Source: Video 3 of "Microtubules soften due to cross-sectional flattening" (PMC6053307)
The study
The authors use optical traps to bend and stretch single, isolated biological filaments in vitro while measuring the applied force, to determine their elastic properties over a wide range of strains. Microtubules are the main subject; bacterial flagellar filaments, of similar outer diameter (about 24 nm) but with only a 2 nm hollow core, are used for comparison and to test the method.

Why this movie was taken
It shows the experiment on one flagellar filament, assembled from flagellin of Salmonella typhimurium strain SJW1660 (a mutant that forms straight filaments). The whole filament carries a fluorescent dye and biotin, and is attached to two neutravidin-coated silica beads of about 1 µm. One trap is held still as the force detector; the other is moved in small steps, in three back-and-forth cycles. Green circles of arbitrary size mark approximate trap positions; the measured force vector and its magnitude (pN, in the green box with rotated text) are overlaid. Single fluorescence view; scale bar 5 µm. Frame interval is not given.

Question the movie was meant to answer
How do the filament's shape and the measured force change as the distance between the traps is changed?

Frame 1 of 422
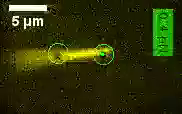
The filament here is a bacterial propeller without its cell: thousands of flagellin subunits stacked into 11 protofilaments around a narrow 2 nm channel. On a living *Salmonella*, a rotary motor turns a helical filament through the flexible hook, and the filament must keep its shape under load to generate thrust. In wild type, mixing two protofilament states creates the helix. SJW1660 flagellin locks all the protofilaments into one state, so the filament is straight and should behave like a simple elastic rod.

Biotin–neutravidin bonds hold the filament to two trapped beads, which now grip it about 6 µm apart. Moving one trap inward should compress the segment between them until it buckles, while moving it outward should pull it taut. Because the beads probably bind to its side, force may also act off-axis and bend the filament near the attachments.

At present the filament is near its relaxed state: the segment between the traps is essentially straight, and the force readout, though hard to read, appears to be below 1 pN. Fainter, blurred fluorescence continues past one bead, probably a free overhang that is out of focus or fluctuating thermally. It would bear no load between the traps, so only the clamped segment is being tested.

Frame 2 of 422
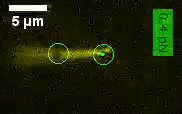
The filament is still resting close to its relaxed state. The traps remain about 6 µm apart, the segment between them stays straight, and the force now reads clearly as 0.4 pN, confirming the earlier sub-piconewton estimate. With a bending stiffness of a few pN·µm², as other work suggests for flagellar filaments, a segment this long with freely pivoting ends should buckle at roughly 1 pN. So 0.4 pN is probably a small residual load or thermal noise, too little to bend the flagellin lattice visibly.

The overhang beyond the bead still appears as a broad haze about 2 µm wide. A filament this stiff should flex thermally by only a few tenths of a micrometre over that length, so the haze more likely comes from the overhang lying out of focus or pivoting with its bead. The overall dimming also affects the background, so it does not indicate loss of subunits or dye.

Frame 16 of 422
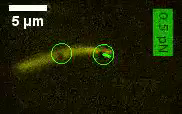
The filament has gone from slight tension into compression, and it takes up the load by bending. The bead with the overhang has been stepped about 0.4 µm inward, leaving the traps roughly 5.5 µm apart. Force on the detector bead first pointed toward its partner, fell to about 0.2 pN, then reversed to push outward at 0.5 pN. The earlier 0.4 pN was therefore probably weak tension, at least in part.

The clamped segment now arches, and the overhang swings about 20° the opposite way, continuing the same curve. It bears no load, so it acts as a pointer for the filament's slope at the bead, and its swing favours pivoting as one cause of the earlier haze.

Bending starts below my roughly 1 pN buckling estimate, as expected if side attachment adds torque. Half a piconewton could hardly shorten the flagellin lattice, so bending and probably bead rotation absorb the inward step.

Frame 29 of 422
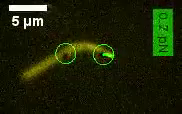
The filament is bending further rather than shortening, and the load has risen only modestly, the soft response expected of a buckled elastic rod. The moving trap has stepped another 0.5 µm inward, to about 5 µm separation. Outward force on the detector bead fluctuates between 0.5 and 1.2 pN and now reads 0.7 pN, so single readings matter less than the weak upward trend.

The segment's arch has deepened, while the load-free overhang stays straight and has swung from about 20° to 30°. This shows that the bead is turning with the filament instead of clamping its angle. The filament runs about one bead radius to the side of each trap centre, supporting side attachment; this offset gives the force a longer lever arm.

The segment turns through roughly 50–60°, and its crest has a radius near 4 µm. For a 24 nm rod, that strains the outermost flagellin by only about 0.3%, probably by slight elastic deformation of subunit contacts. No kink suggests local failure or a protofilament-state switch.

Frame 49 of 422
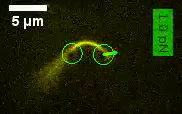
The filament keeps yielding by bending: the traps have closed by nearly another micrometre, to about 4 µm, yet outward force has risen only from 0.7 to about 1 pN, with a 1.2 pN reading on the way. Once buckled, an elastic rod accommodates further shortening by rotating its ends and deepening its arch, so load climbs slowly. The overhang has swung from about 30° to nearly 50°, again reporting bead rotation.

The bend is not confined to the image plane. The overhang was briefly sharp while the arch blurred, then the arch sharpened as the overhang faded, so they lie at different depths; this supports defocus as a main source of the earlier haze. The arch also looked flatter before deepening again, probably because the filament and beads rolled about the line joining the traps.

The segment now turns through roughly 80–90°, a radius near 3 µm and about 0.4% strain in the outer flagellin. The curve stays smooth, with no visible kink.

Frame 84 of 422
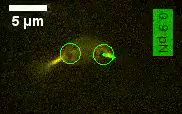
The filament has passed the deepest bend of this compression stroke and is starting to unload, with its resistance still near 1 pN. The traps closed to about 3.5 µm, then reopened to about 4.3 µm. Outward force averaged about 1.2 pN near closest approach, with readings up to 1.3–1.4 pN, and has eased to 0.9 pN. So load rises with bending, but only gently, as expected of a buckled elastic rod. At the deepest bend the smooth arch had a crest radius near 1.9 µm, putting outer flagellin strain at about 0.6%.

When reopening passed about 4.1 µm, the overhang lay near 50°, much as it had at that separation during closing, when its haze made the angle less certain. Force was similar within its fluctuations. This suggests elastic recovery, with no visible kink or lattice switch.

The arch then blurred while the overhang first sharpened, then looked shorter and blurred at its tip. The bent filament and beads are probably rolling about the line between the traps, so the overhang's present 30° likely exaggerates the straightening.

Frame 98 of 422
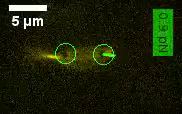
The filament is still buckled even though its overhang now looks almost straight. The traps have reopened from about 4.3 to 5 µm, but the detector bead is still pushed outward with 0.9 pN, within the range recorded at this separation during closing. An elastic rod that had truly straightened would have lost that load.

Instead, the arch has probably rolled about the line between the beads until its bend points mostly along the viewing axis. The overhang swung through that line, wavered, and now tips about 10° to the opposite side. It is sharp only near the bead and fades outward, as expected if it tilts in depth, while the arch is a haze straddling the line. If its true slope is still near 30°, the roll is roughly 100°.

Such rolling costs little elastic energy if both beads turn together, so thermal motion could drive it. The overhang therefore reports slope reliably only when the bend lies in the image plane, and curvature cannot be judged here.

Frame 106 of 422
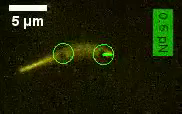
The filament is still buckled, and its bend has rolled back toward the image plane while the traps kept reopening, from about 5 to 5.2 µm. The overhang moved steadily from about 10° on the far side, through the line between the beads, to roughly 20° on its original side, sharpening progressively toward its tip. Meanwhile the haze straddling the beads gathered into an arch on the opposite side. Opening the traps should reduce the bend, so its apparent return strongly supports the earlier rolling interpretation over true straightening.

Outward force eased from 0.9 to about 0.6 pN, most of it early and within the usual fluctuations, while the tilt changed greatly. Rolling therefore seems to cost little, as expected if both beads turn with the filament; thermal motion is a probable driver.

Tilt and force now lie close to their values at similar separations during closing, consistent with elastic recovery. The arch remains blurred, probably at another depth, so some tilt may still be hidden.

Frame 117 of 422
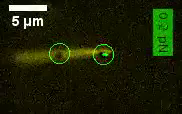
The filament is now unloading for real and nearing its straight rest state. As the traps reopened from about 5.3 to 5.8 µm, outward force on the detector bead fluctuated between about 0.4 and 0.7 pN, then fell to 0.2 pN. At the earlier apparent straightening it was still carrying 0.9 pN, so falling load, rather than overhang angle alone, identifies genuine relaxation.

Rolling still contributes. The overhang swung from about 20° to under 10° while the traps barely moved, too abrupt for unbending alone. Later, the overhang blurred while the clamped segment sharpened into a shallow arch and then a nearly straight rod, a reversal of which part lies in focus. The filament probably rolled again, carrying the overhang out of the focal plane, so its present 3–5° may hide some tilt.

The small load and broad overhang haze now resemble the starting state, suggesting that the flagellin lattice is recovering elastically, without an obvious permanent bend. Complete recovery awaits crossing zero force into tension.

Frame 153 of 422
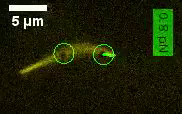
The filament has completed its first compression cycle by passing into tension, and it is now buckling again in the second. As the traps opened from about 5.8 to 6.2 µm, force reversed to pull the detector bead inward, reaching 2.4 pN. It fell back as they closed, and at 5.2 µm the filament pushes outward with 0.8 pN.

Tension rose by about 1.5 pN over the last quarter micrometre, far more steeply than the compressive load. By rough calculation, 2 pN stretches this flagellin rod by under a nanometre. Bead rotation, bending near the attachments and trap compliance therefore probably supplied the extension. The segment moved onto the trap axis while the overhang faded into deep haze, as expected if side-attached beads turned and tilted it out of focus. The earlier haze may thus reflect tension as well as rolling.

Tension near 6.1 µm was about 1.6 pN opening and 1.1–1.5 pN closing; where load climbs this steeply, a few hundredths of a micrometre would account for the difference. Force also passed through zero near 5.8 µm in both directions. With the overhang's present 25°, as in the first stroke, this supports elastic recovery.

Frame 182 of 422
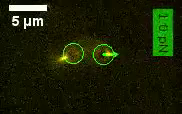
The filament is bending deeply again in the second compression stroke, but mostly out of the image plane. The traps closed from 5.2 to about 4 µm while outward force fluctuated between about 0.6 and 1.2 pN and now reads 1.0 pN, close to the first stroke at this separation. This reproduces the soft response of a buckled elastic rod, with no sign of weakening from the earlier bending or tension.

The overhang fell from about 25° almost onto the line between the beads near 4.7 µm, fading from its tip. It recovered to about 35° near 4.3 µm, then shrank to a short, bright stub beside the bead. Filament loss is an unlikely explanation, since the tip faded gradually into haze. More probably the bent filament rolled about the trap axis, partly back, and away again, so the overhang now plunges steeply through the focal plane. A bright spot has also appeared at the detector bead, perhaps the other end plunging too, while the arch between them is only faint haze. If its true slope is near the first stroke's 50°, the roll is probably about 60°.

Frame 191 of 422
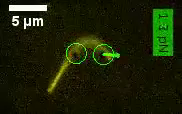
The filament is again bent about as far as at the turning point of the first stroke, and most of the apparent change comes from its bend plane rolling back toward the image plane. The traps closed from about 4 to 3.6 µm, but over only about 0.1 µm of that the overhang went from a short stub to a long straight rod, and it now slopes at almost 60°, nearly 5 µm long. Sharp focus spread from the bead toward its tip, so its steep tilt in depth was removed. This supports rolling and rules out filament loss. As it happened, the bright spot at the detector bead faded and the arch gathered between the beads. The arch stays blurred, so it probably lies at another depth.

True bending also increased: outward force rose from 1.0 to about 1.3 pN, within the range read at this separation in the first stroke. This fits the gently rising load of a buckled elastic rod and again shows no softening. Flagellin at the crest is probably strained by roughly 0.6%, without a visible kink.

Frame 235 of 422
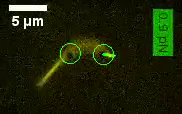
The filament has gone through its deepest bend so far and is unloading elastically in the second cycle. The traps closed to about 3 µm, where the overhang steepened to nearly 75°, then reopened to about 4.3 µm. Outward force fluctuated between about 1.0 and 1.4 pN around closest approach and eased to 0.9 pN, again the gentle force change of a buckled elastic rod.

As the traps reopened, the clamped segment came into sharp focus as one smooth arch that flattened progressively, while the overhang spread into haze. This is the clearest evidence yet against a kink or local protofilament switch, even though the outer flagellin at the deepest bend was probably strained by roughly 0.9%. The two parts then exchanged focus, probably because the bent filament rolled about the trap axis, although a whole-filament shift in depth could contribute.

The overhang now lies near 45°. At this same separation in the first reopening it appeared at 30°, supporting the earlier view that rolling had exaggerated straightening then.

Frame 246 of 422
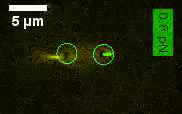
The filament is easing out of compression, but it is still buckled: its bend has rolled almost entirely into the viewing axis. The traps opened from about 4.3 to 4.8 µm while outward force held near 0.8–0.9 pN, then eased to roughly 0.6–0.8 pN (the last reading is hard to make out). A straightened rod would not push like this.

The overhang first flattened gradually from 45° to about 35°, largely compatible with elastic unbending. It then dropped quickly through the line between the beads to about 5° on the far side, keeping only a short sharp stub beside its bead, while the arch spread into haze across that line. With an expected true slope near 30–35°, the roll is probably just over 90°.

A similar roll occurred during the first reopening, hinting at a favoured orientation from bead attachment, but two cases could be chance.

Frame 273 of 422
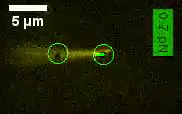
The filament has left its second compression cycle and is being pulled taut. As the traps opened from about 4.8 to 5.9 µm, outward force fluctuated between about 0.5 and 0.9 pN until roughly 5.6 µm, fell to 0.1 pN near 5.8 µm, then reversed to a 0.7 pN inward pull. That swing of about 1.4 pN over 0.4 µm contrasts with the earlier soft response, as expected when a buckled rod regains axial stiffness on straightening.

First the bend rolled back toward the image plane: the overhang returned to about 20° on its original side. By 5.4 µm the overhang was sharp along its length, so 20° is probably close to its true slope, and it matches the first compression stroke.

Force again crosses zero near the same separation, arguing against bead slippage or permanent bending of the flagellin lattice. Under tension the segment again lies nearly on the trap axis while the overhang blurs, strengthening the case that tension turns the side-attached beads.

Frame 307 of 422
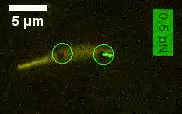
The filament has passed through its strongest tension so far and begun its third compression. As the traps opened from about 5.9 to 6.4 µm, the inward pull on the detector bead rose from 0.7 through 2.4 to about 3.5 pN. It then fell to 2.0 pN as the traps closed, reversed near 5.8 µm, and became an outward push of about 0.5–0.6 pN at 5.4 µm.

The response stiffens steeply with extension, probably because side-attached beads rotate until the filament lines up with the pulling axis, leaving less slack. At peak tension the overhang faded almost completely into haze, then returned sharp to its tip as the load reversed. It had probably tilted in depth with its bead rather than bleached or broken, and the biotin–neutravidin attachments held.

The arch has reappeared, blurred, opposite an overhang sloping at about 15–20°, close to its tilt at this separation before. The unchanged force reversal point again argues against bead slippage or permanent deformation of the flagellin lattice.

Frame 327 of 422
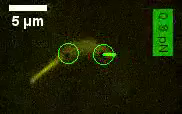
The filament is bending more deeply in its third compression, while a brief roll hid and then re-exposed the bend. The traps closed from 5.4 to 4.6 µm, yet outward force only fluctuated between about 0.5 and 1.0 pN and now reads roughly 0.8–0.9 pN. The buckled rod's soft response therefore persists after the 3.5 pN pull.

The overhang first steepened to just over 20°. It then faded from its tip, passed just beyond the line between the beads near 5 µm, and returned as a short stub. By the present frame it was straight and sharp at about 40°, although the traps had closed by only about 0.1 µm. Rolling by roughly 100° and back explains this, with thermal motion a probable driver; the load showed no matching jump. The 40° tilt fits between the first stroke's 30° at 5 µm and 50° at 4 µm, supporting elastic recovery.

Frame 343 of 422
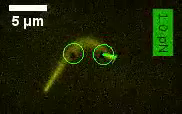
The filament is bending further into its third compression, this time with little sign of rolling. The traps closed from 4.6 to about 4 µm while the overhang steepened progressively from 40° to roughly 55°. It kept nearly the same length and stayed sharp along most of it, so this slope is mostly true bending. Outward force only fluctuated between about 0.7 and 1.2 pN around a mean near 1 pN, so the soft response persists. The angle is slightly above the first stroke's 50° at 4 µm, a gap within the scatter that rolling can cause.

By rough calculation, an ideal pinned rod closed this far would have end slopes of 65–70°. The overhang's line passes about 0.4 µm from the trap centre, on the arch's outer side. Rotation of side-attached beads would carry their attachments apart, probably sparing the filament some bending. Outer flagellin strain is probably near 0.5%, with no visible kink, although the arch is blurred.

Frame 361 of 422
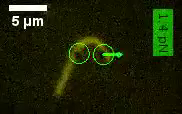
The filament is now close to its deepest bend of the third compression, and its resistance is visibly climbing. As the traps closed from about 4 to 3.2 µm, outward force rose through successive readings of roughly 1.2 and 1.3 pN to 1.4 pN, matching the highest pushes read in the first two cycles. Elastic-rod theory predicts this gradual stiffening at large bends, so the rise argues against weakening of the flagellin lattice by the earlier cycles.

For much of the closing, the clamped segment was sharp: one smooth arch, tightening as the beads approached, with no kink or straight facet to suggest local protofilament switching. Its crest radius tightened to roughly 1.6 µm, putting outer flagellin strain at about 0.7–0.8%, somewhat above the 0.5% estimated at 4 µm.

The overhang meanwhile faded toward its tip, and has returned at nearly 70°, between the second cycle's values at 3.5 and 3 µm. Because the arch kept its height, any roll was probably modest, though a shift in depth could contribute.

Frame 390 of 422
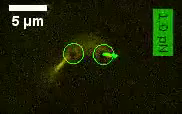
The filament has passed the deepest bend of its third compression and is now unloading elastically. The traps closed to about 3 µm, then reopened to about 3.9 µm. Outward force reached 1.5 pN around closest approach, the highest push of the movie so far. It then mostly fluctuated between about 1.0 and 1.4 pN and now reads 1.0 pN, close to the values measured at this separation during closing. So little energy seems to be lost in bending and recovering.

The overhang steepened to about 75° and has since eased to about 50°, close to the 55° seen here on the way in. The arch stayed one smooth curve at its tightest, with no visible kink despite probably about 0.9% strain in the outer flagellin.

As reopening began, the arch abruptly blurred while the overhang sharpened beside its bead and faded toward its tip. Its slope barely changed then, so a roll of only about 30° is probably enough: over a few micrometres, it would move the tip about 2 µm in depth.

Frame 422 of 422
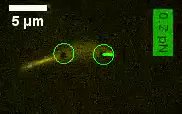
The filament is still springing back from its third compression as the movie ends, lightly buckled and not yet at zero load. The traps reopened from about 3.9 to 5.2 µm, while outward force fluctuated between about 0.7 and 1.2 pN, then between 0.6 and 0.9 pN, ending near 0.7 pN. Force and the overhang's nearly 20° tilt match the first reopening here, so three bends and a 3.5 pN pull have caused no visible softening or set. The third return to tension is not shown.

The overhang held near 50°, then dropped abruptly to about 30° between 4.4 and 4.6 µm while fading from its tip. A roll of roughly 50° probably explains that step. Near 5.1 µm it briefly swung to within about 5° of the line between the beads, as the arch dispersed into haze, then returned, sharp almost to its tip. The steady push during this swing again points to rolling, and the final slope is probably close to true.

Across all cycles, the flagellin rod bends smoothly under a push that rises gently from about 0.5 to 1.5 pN, but stiffens steeply when pulled straight, as expected of an elastic rod on pivoting, side-attached beads.

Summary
A bacterial flagellar filament is a stiff tube of stacked flagellin; this mutant forms straight filaments, so it should act as a simple elastic rod. Two trapped beads grip it about 6 µm apart, and a free overhang beyond the moving bead shows how steeply that end is tilted. No frame interval is given, so times are frame numbers.

- Cycle 1 (1–117, tension by 153): The filament was already arched at about 0.5 pN (16). Closing the traps to about 3.5 µm raised the push to about 1.2 pN (near 65). On reopening it straightened, then came under tension of up to 2.4 pN.
- Cycle 2 (153–273, tension by 307): It arched more deeply, to about 3 µm separation at 1.0–1.4 pN, then recovered and bore about 3.5 pN of tension.
- Cycle 3 (307–422): It reached about 3 µm and 1.5 pN between 361 and 390. At the end it was still lightly buckled.

The bend often appeared to roll out of the image plane (98, 182, 246, and briefly near 320 and 419), so focus and tilt sometimes misrepresented the true shape.

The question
Shortening the trap distance makes the filament bow into a smooth, deepening arch while outward force rises gently, averaging about 0.6 pN at 5.4 µm, 1.0 pN at 4.2 µm and 1.3 pN at 3 µm (16–65, 153–205, 307–367). Lengthening it flattens the arch. Force reverses near 5.8 µm in every pass, then tension climbs steeply over a few tenths of a micrometre (117–153, 273–307). Bending begins gradually around zero force instead of at a sharp buckling threshold, as expected for side attachment. Bead rotation probably shapes the stiffening too, so it does not measure flagellin stretching alone. Forces and tilts largely repeat between cycles, indicating elastic behaviour.

The movie answers clearly in its trends, but only partly in detail: rolling and defocus hide curvature, readings fluctuate, and the third return to tension is missing. The arch is clearest at 37–67, 215–231 and 351–369.

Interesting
1. No visible switch under strain. The arch stayed smooth at an estimated 0.9% outer strain. In other work, straight filaments of the two protofilament states differ in length by about 1.5%, and the switch is placed in the subunit layer about 4.5 nm from the axis (PMC3605589), where this bend strains flagellin by less than 0.4%. The lattice may therefore have stayed well below its switching threshold. I am fairly confident there was no large kink, but not about small or local switches. Bending more tightly, and comparing wild-type filaments, would test this.

2. The bend rolls. Steep changes of tilt and focus without matching changes of force suggest that the filament and beads turn together at little energy cost. The largest rolls came at intermediate separations, roughly 4–5 µm. Confidence is high for rolling, low for a thermal driver or favoured orientation. Three-dimensional imaging with marked beads, over many cycles at varied speeds, could separate these.

3. Little loss or fatigue. At matched separations, the push averaged only about 0.05 pN higher closing than reopening, roughly 5%. Flagellin contacts thus appear to store and return most bending energy, which could help a propeller survive repeated loading. Confidence is moderate, given the fluctuations and only three cycles. Hundreds of cycles at different rates, with averaged force–distance loops, would measure dissipation and softening.

